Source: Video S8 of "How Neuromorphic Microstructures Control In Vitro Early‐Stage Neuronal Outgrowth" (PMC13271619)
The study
The authors print arrays of artificial spines (thin, stubby or mushroom-shaped) in IP-Dip resin on fused silica by two-photon polymerization, at three densities, coat them with poly-L-lysine, and examine early outgrowth and adhesion of primary cortical neurons from chicken embryos (eggs incubated 9 days).

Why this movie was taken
It is one of nine live recordings, one for each combination of shape and density. This one is for stubby spines at low density (0.045 spines/µm²); the supplementary heading says "medium-density" but its description, and the order of the videos, say low. Brightfield imaging at 37 °C, with no fluorescent marker, so grey levels report no protein. Single panel; patterned patches lie at the right edge (top, middle, bottom) and the rest looks unpatterned. Nothing in the frames says which patch is the stubby array. The series covers the first 24 h of culture in 73 frames; the frame interval is not stated, and no clock or scale bar is visible.

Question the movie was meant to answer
How do neurites and growth cones behave over the first day on this array, compared with other shapes, densities and flat substrate?

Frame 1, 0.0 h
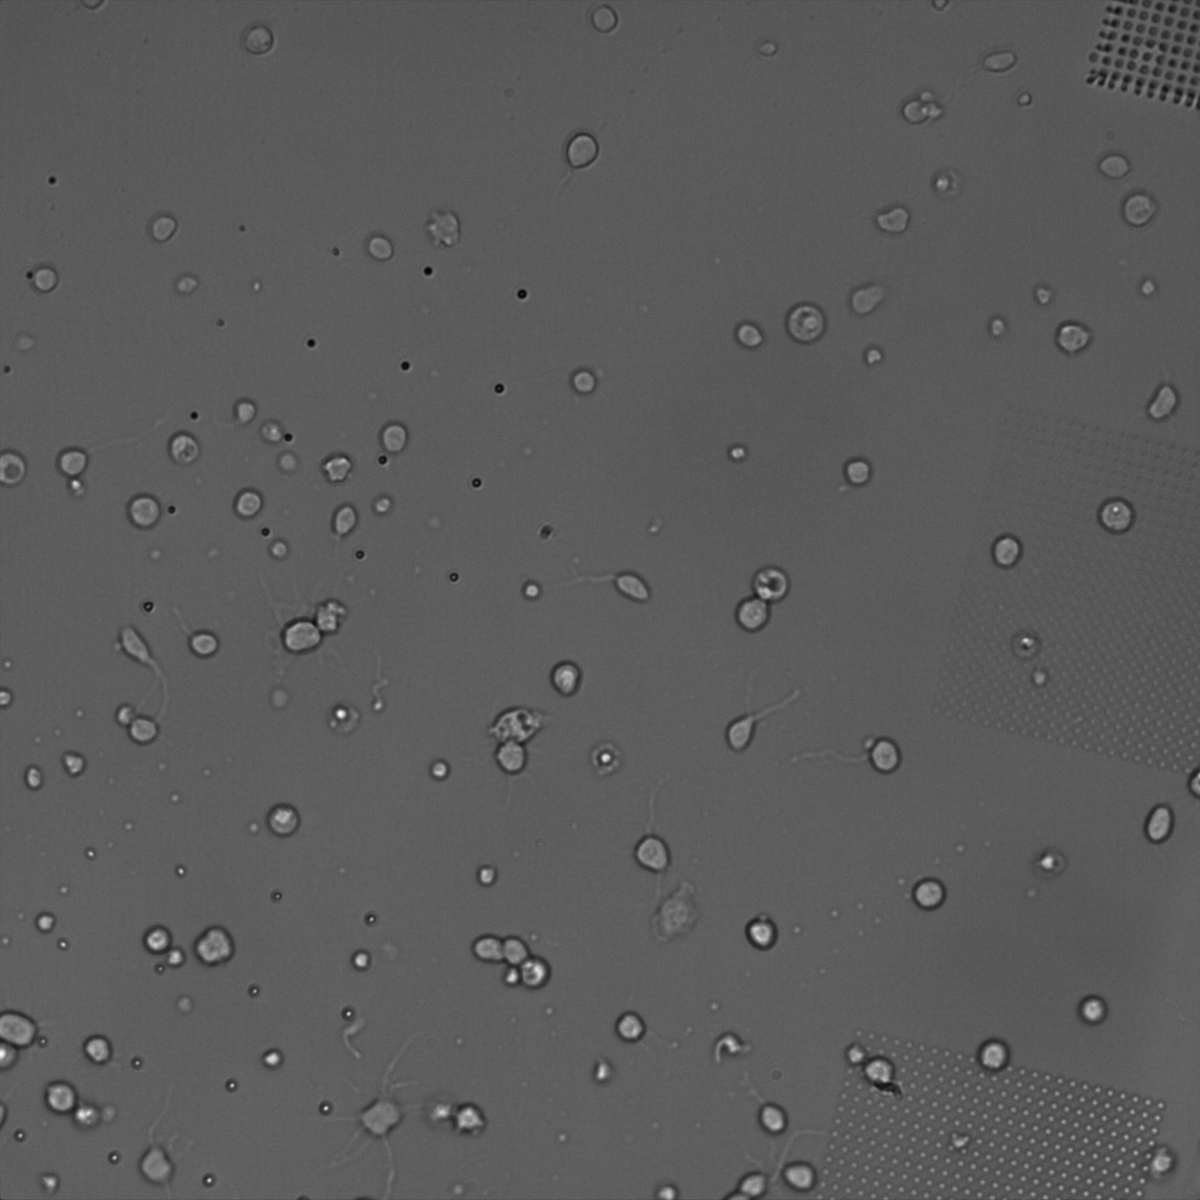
These are cortical neurons from embryonic chick brain, freshly dissociated and settling on poly-L-lysine, a polycation that holds the negatively charged cell surface without any specific guidance signal. Dissociation shears off most processes, so each neuron must rebuild its shape. In cultured neurons generally, actin-driven filopodia and lamellipodia probe the surface, adhesions resist actin's rearward flow, and microtubules advance behind to consolidate a neurite tipped by a growth cone. The experiment asks whether artificial spines alter that probing and anchoring. The three dense patches share one pitch, under half a soma diameter, which matches the paper's high-density stubby movie. The field away from them is not all blank: lattices of single dots, about three soma diameters apart, run among the cells farthest from the patches. The paper's low-density thin and mushroom movies show that same spacing, so these lattices, not the patches, probably include the low-density stubby array. At that spacing a growth cone would meet one spine at a time.

The population is at the start of this process and is not synchronous. Most somata are still round and without visible neurites. A minority already have one or two thin processes, and a few radiate several. These were probably regrown between plating and filming, though some may have survived dissociation. Granular, ragged bodies and small fragments suggest dissociation damage. The few cells on the dense patches are mostly rounded, while one neuron beside the lower patch has a curved process near its border. With so few cells, no topographic preference can be inferred yet.

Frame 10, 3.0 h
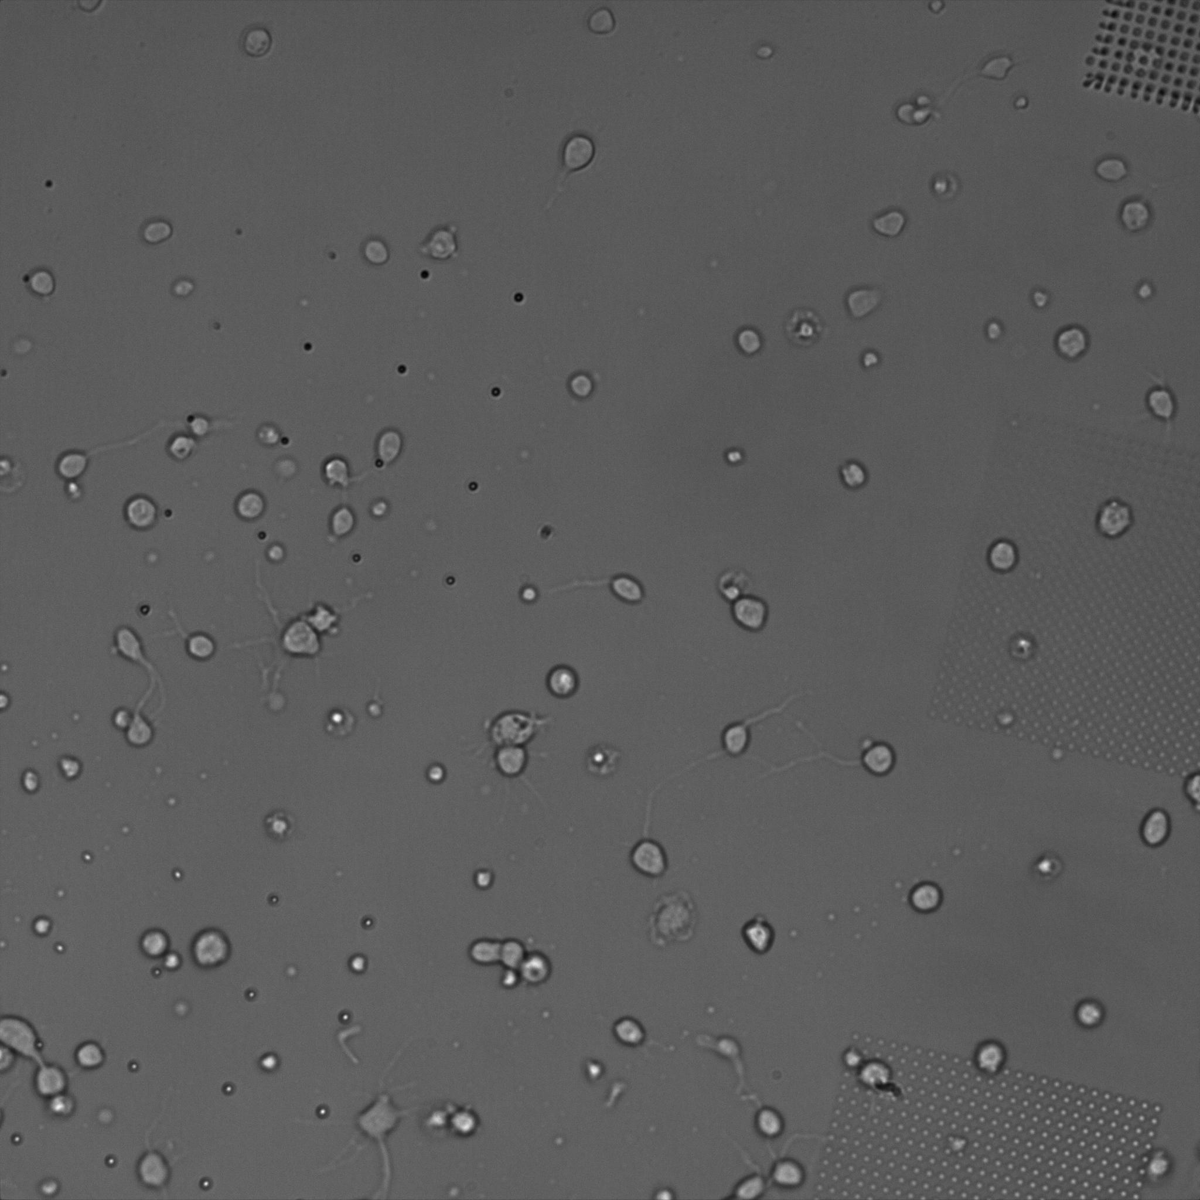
The surviving neurons are moving from attachment to outgrowth, mostly outside the dense patches. One long neurite now bridges two central neurons, while a nearby neuron's single process has become two diverging branches, consistent with actin-driven probing followed by microtubule entry; one branch tip already nears its neighbour's neurite. Above the multipolar neuron, thin processes now link three small cells. At the far edge from the patterns, a large soma becomes teardrop-shaped as its process contacts a round cell between about 1.3 and 2 h. That cell then sits closer to it, so the link probably bears tension; synapses cannot be inferred.

Other cells are dying: several smooth, round somata collapse into granular remnants, one within 0.7 h, suggesting loss of membrane integrity, probably after dissociation stress. Another blebs and rounds up again, so blebbing there is not yet terminal.

A curled body near the lower patch has stretched into a process-bearing cell, so not every ragged body was debris. Cells on the patches stay largely rounded, but one at the middle patch's border now has processes at opposite poles.

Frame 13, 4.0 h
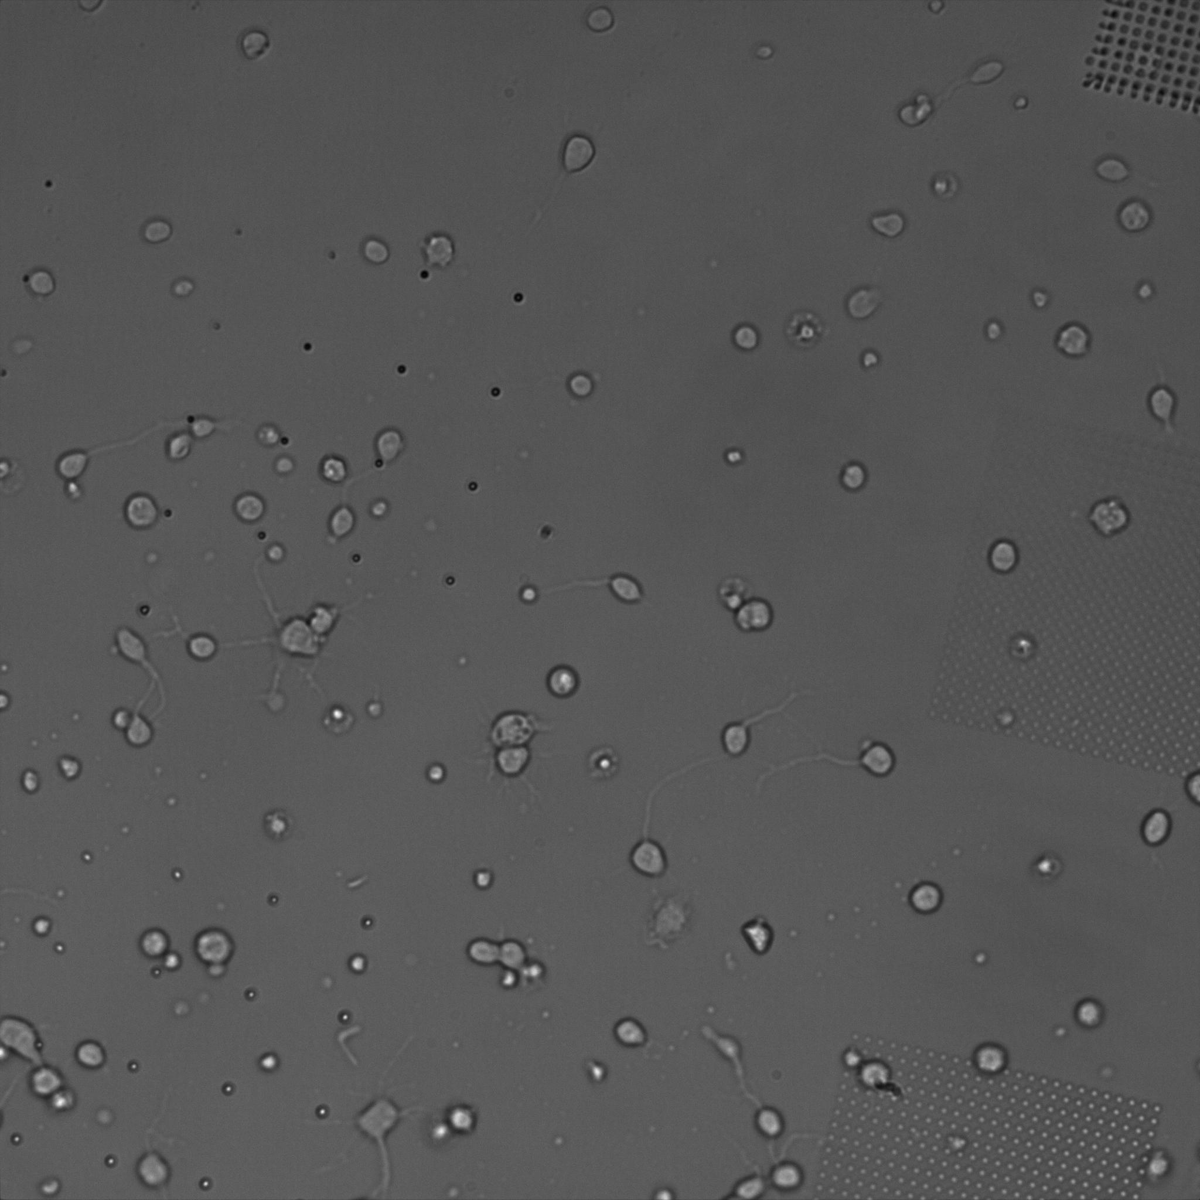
The neurons are now turning branches into contacts as well as adding them. The right-hand central neuron keeps both of its diverging branches: one meets its neighbour's distal neurite by 3.7 h as a thin, continuous strand, and the other lengthens and bends at its tip. Both therefore found enough adhesion to persist, which fits microtubule entry, though nothing here reports microtubules. The neighbour meanwhile loses sight of a fine second process. Outgrowth continues slowly elsewhere: one pear-shaped neuron's neurite lengthens by less than a soma diameter. The multipolar neuron's process reaches a neighbour by 3.3 h, and by 3.7 h that neighbour's own process ends in a forked tip, as an exploring growth cone might.

Near the upper patch, a multipolar cell becomes a spindle aligned with its link to a cell pair, suggesting tension along that process.

Death continues: one clustered cell collapses to fragments between 3.7 and 4.0 h. A cell on the middle patch changes between rounder and lobed, probably cortical blebbing, without a clear neurite. Topographic guidance remains unproven.

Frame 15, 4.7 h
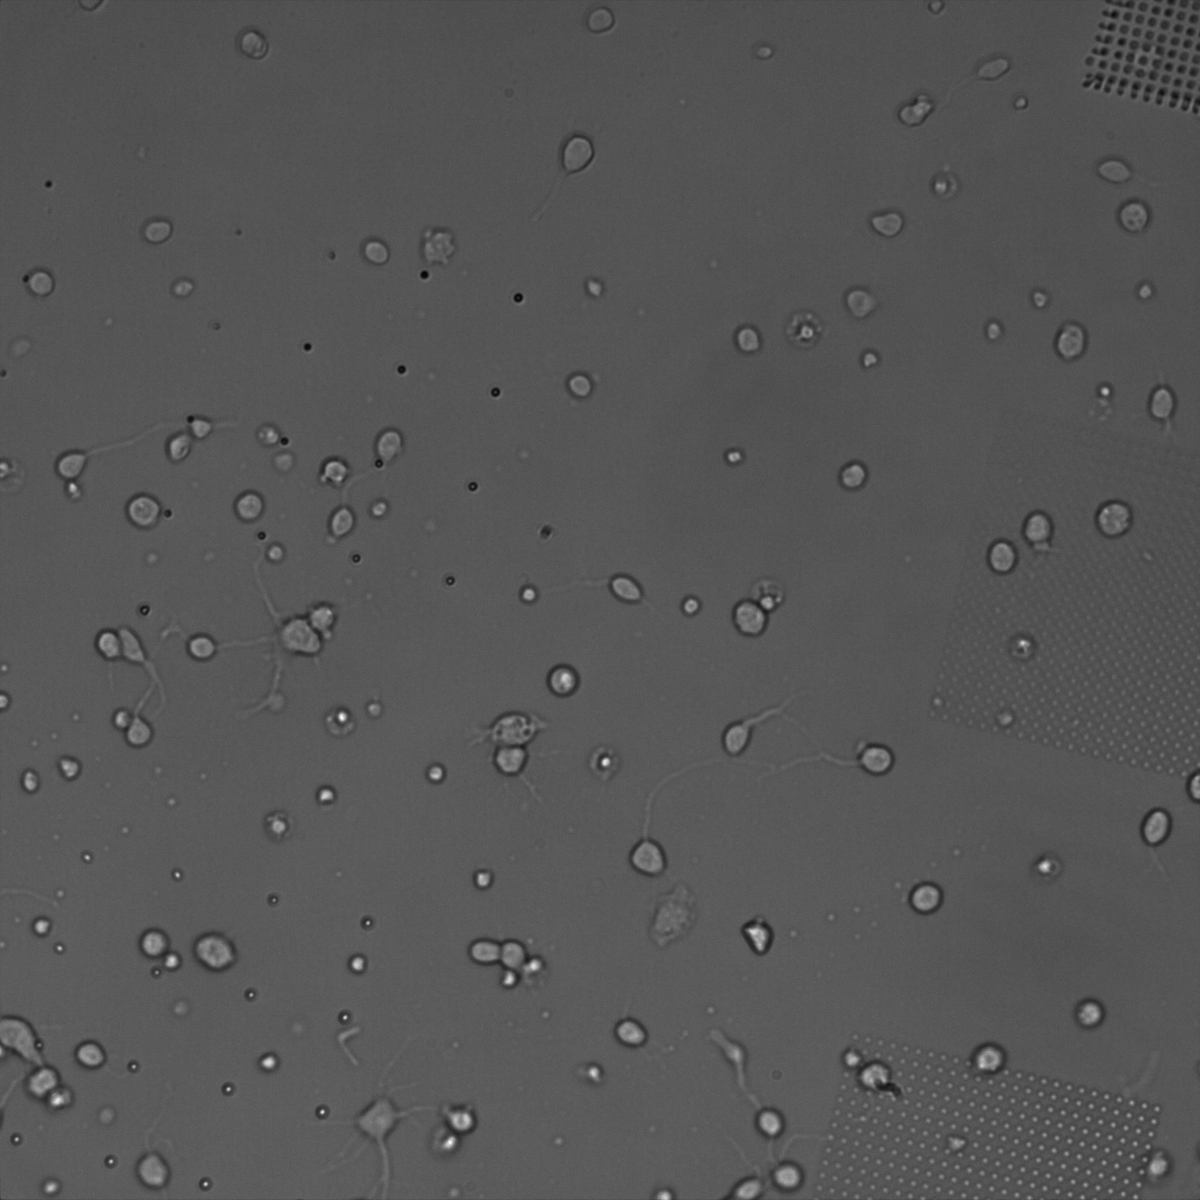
Several neurons are joining their neurites into a small network. The right-hand central neuron's upper branch stays attached to its neighbour's distal neurite, so that neuron built the strand. Its lower branch is met in turn: the neurite of the neuron below passes the neighbour's soma and, by 4.7 h, its tip lies beside that branch. Contact probably favours adhesion, but does not show a synapse.

The multipolar neuron extends a process past the small round body it had reached, while a neighbouring process shortens, so extension and retraction coexist in one cell. The ragged body beneath the central group is now broader and more clearly outlined, probably a flattening cell rather than debris.

Cells are still arriving: one appears against the spindle neuron by 4.3 h, another on the middle patch by 4.7 h. The latter already has a small fringe or short process, perhaps made before landing. The blebbing cell there is smoother, supporting reversible blebbing; guidance remains unproven.

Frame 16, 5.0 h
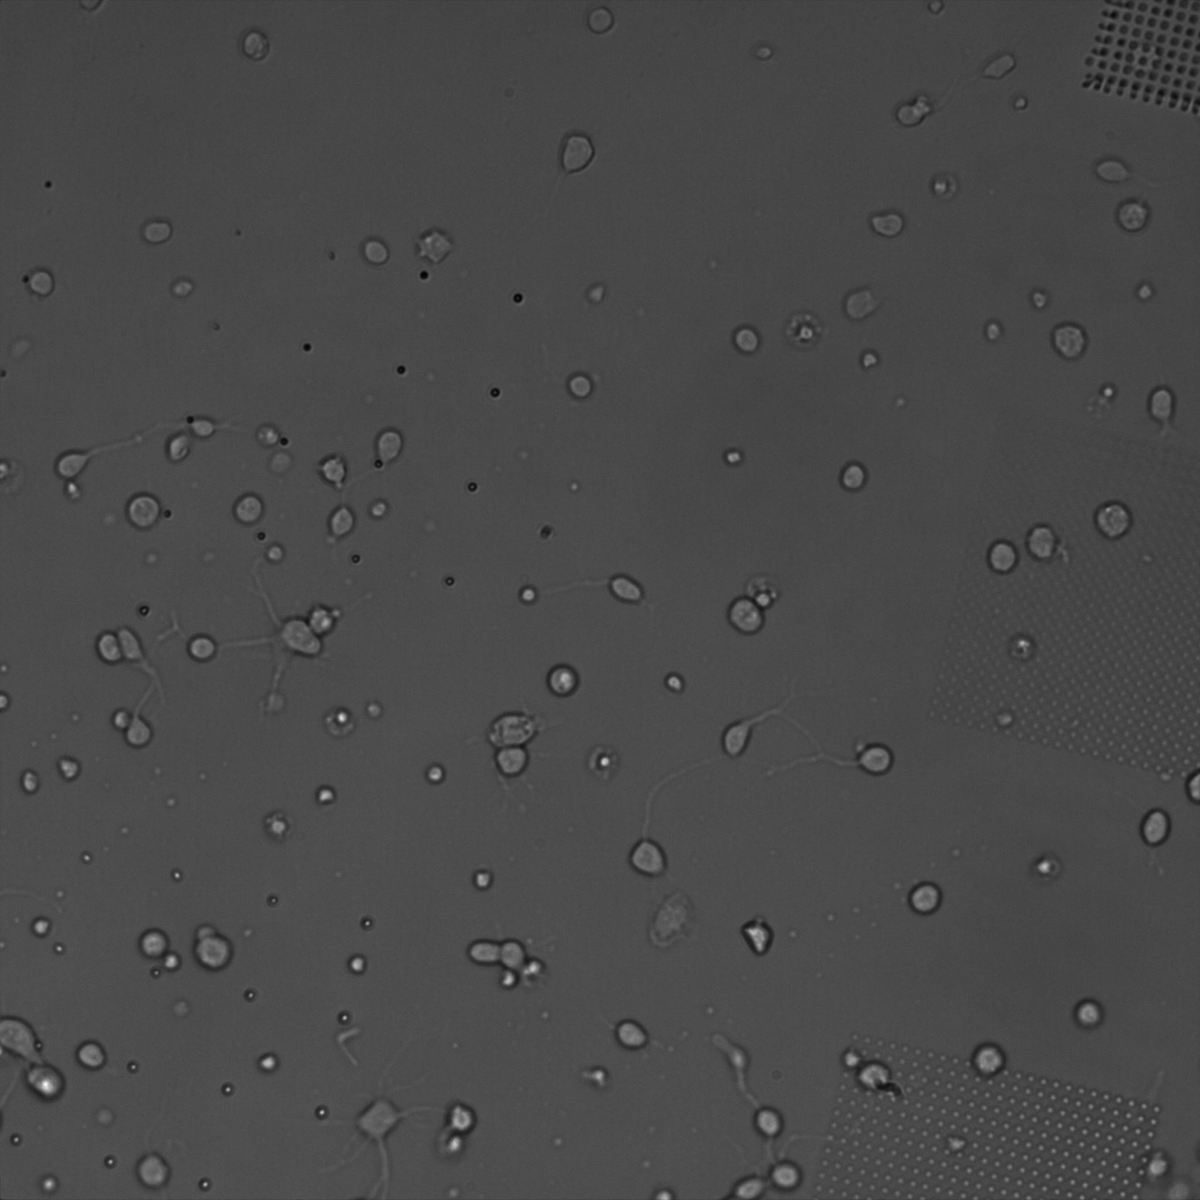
Retraction now visibly offsets outgrowth in the multipolar neuron, which loses most of its extension beyond the small round body. The broad cell beneath the central group draws in its fringe, making further spreading doubtful. Such reversals suggest adhesions failing to hold against actin flow and contractility. The central neurons do not follow: the upper strand between them persists, and the lower neuron's neurite, though very faint in this dim frame, can still be followed most of the way to the branch it had met. A loss of that contact is not shown.

Elsewhere probing continues: the process of the multipolar neuron's round neighbour now has a clear fork, and a cell left of the lower patch has fine processes on opposite sides. One large round cell gains a smooth bulge, probably a bleb, though an attached small cell is possible.

The recent arrival on the middle patch shifts by roughly half a soma diameter, and its fringe now lies at its side, suggesting weak anchorage rather than demonstrated guidance.

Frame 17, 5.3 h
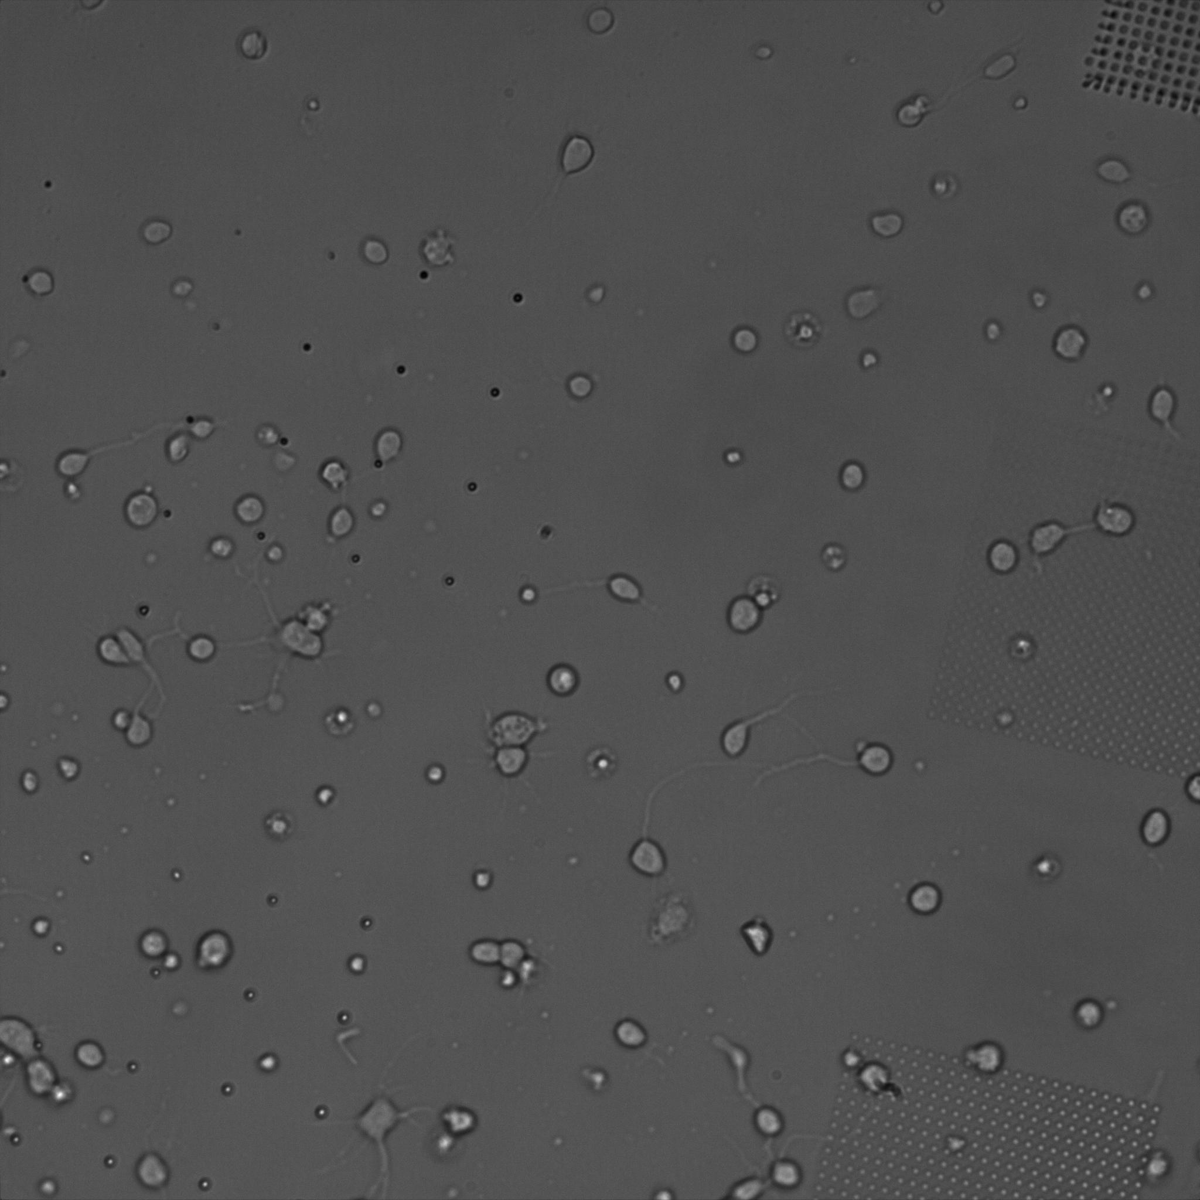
Neurons on the middle patch now show clear outgrowth. The recent arrival, which I read as weakly anchored, has become elongated and is joined to its neighbour by a short process about a soma diameter long, with a second process pointing elsewhere. It has therefore gained enough grip to polarise, though the bridge may follow the neighbour rather than the spines, and either cell could have made it.

Outside the dense patches, the multipolar neuron's retraction proves reversible: it again sends a process past the small round body, ending in a broad, irregular tip, probably a growth cone. The lower central neuron's neurite is again clear as far as its neighbour's process, so that contact probably held. The round neighbour's forked process now meets the adjoining cell pair.

The large round cell has lost its bulge, favouring a bleb over an attached cell. A spiky cell collapses into granules, probably dying.

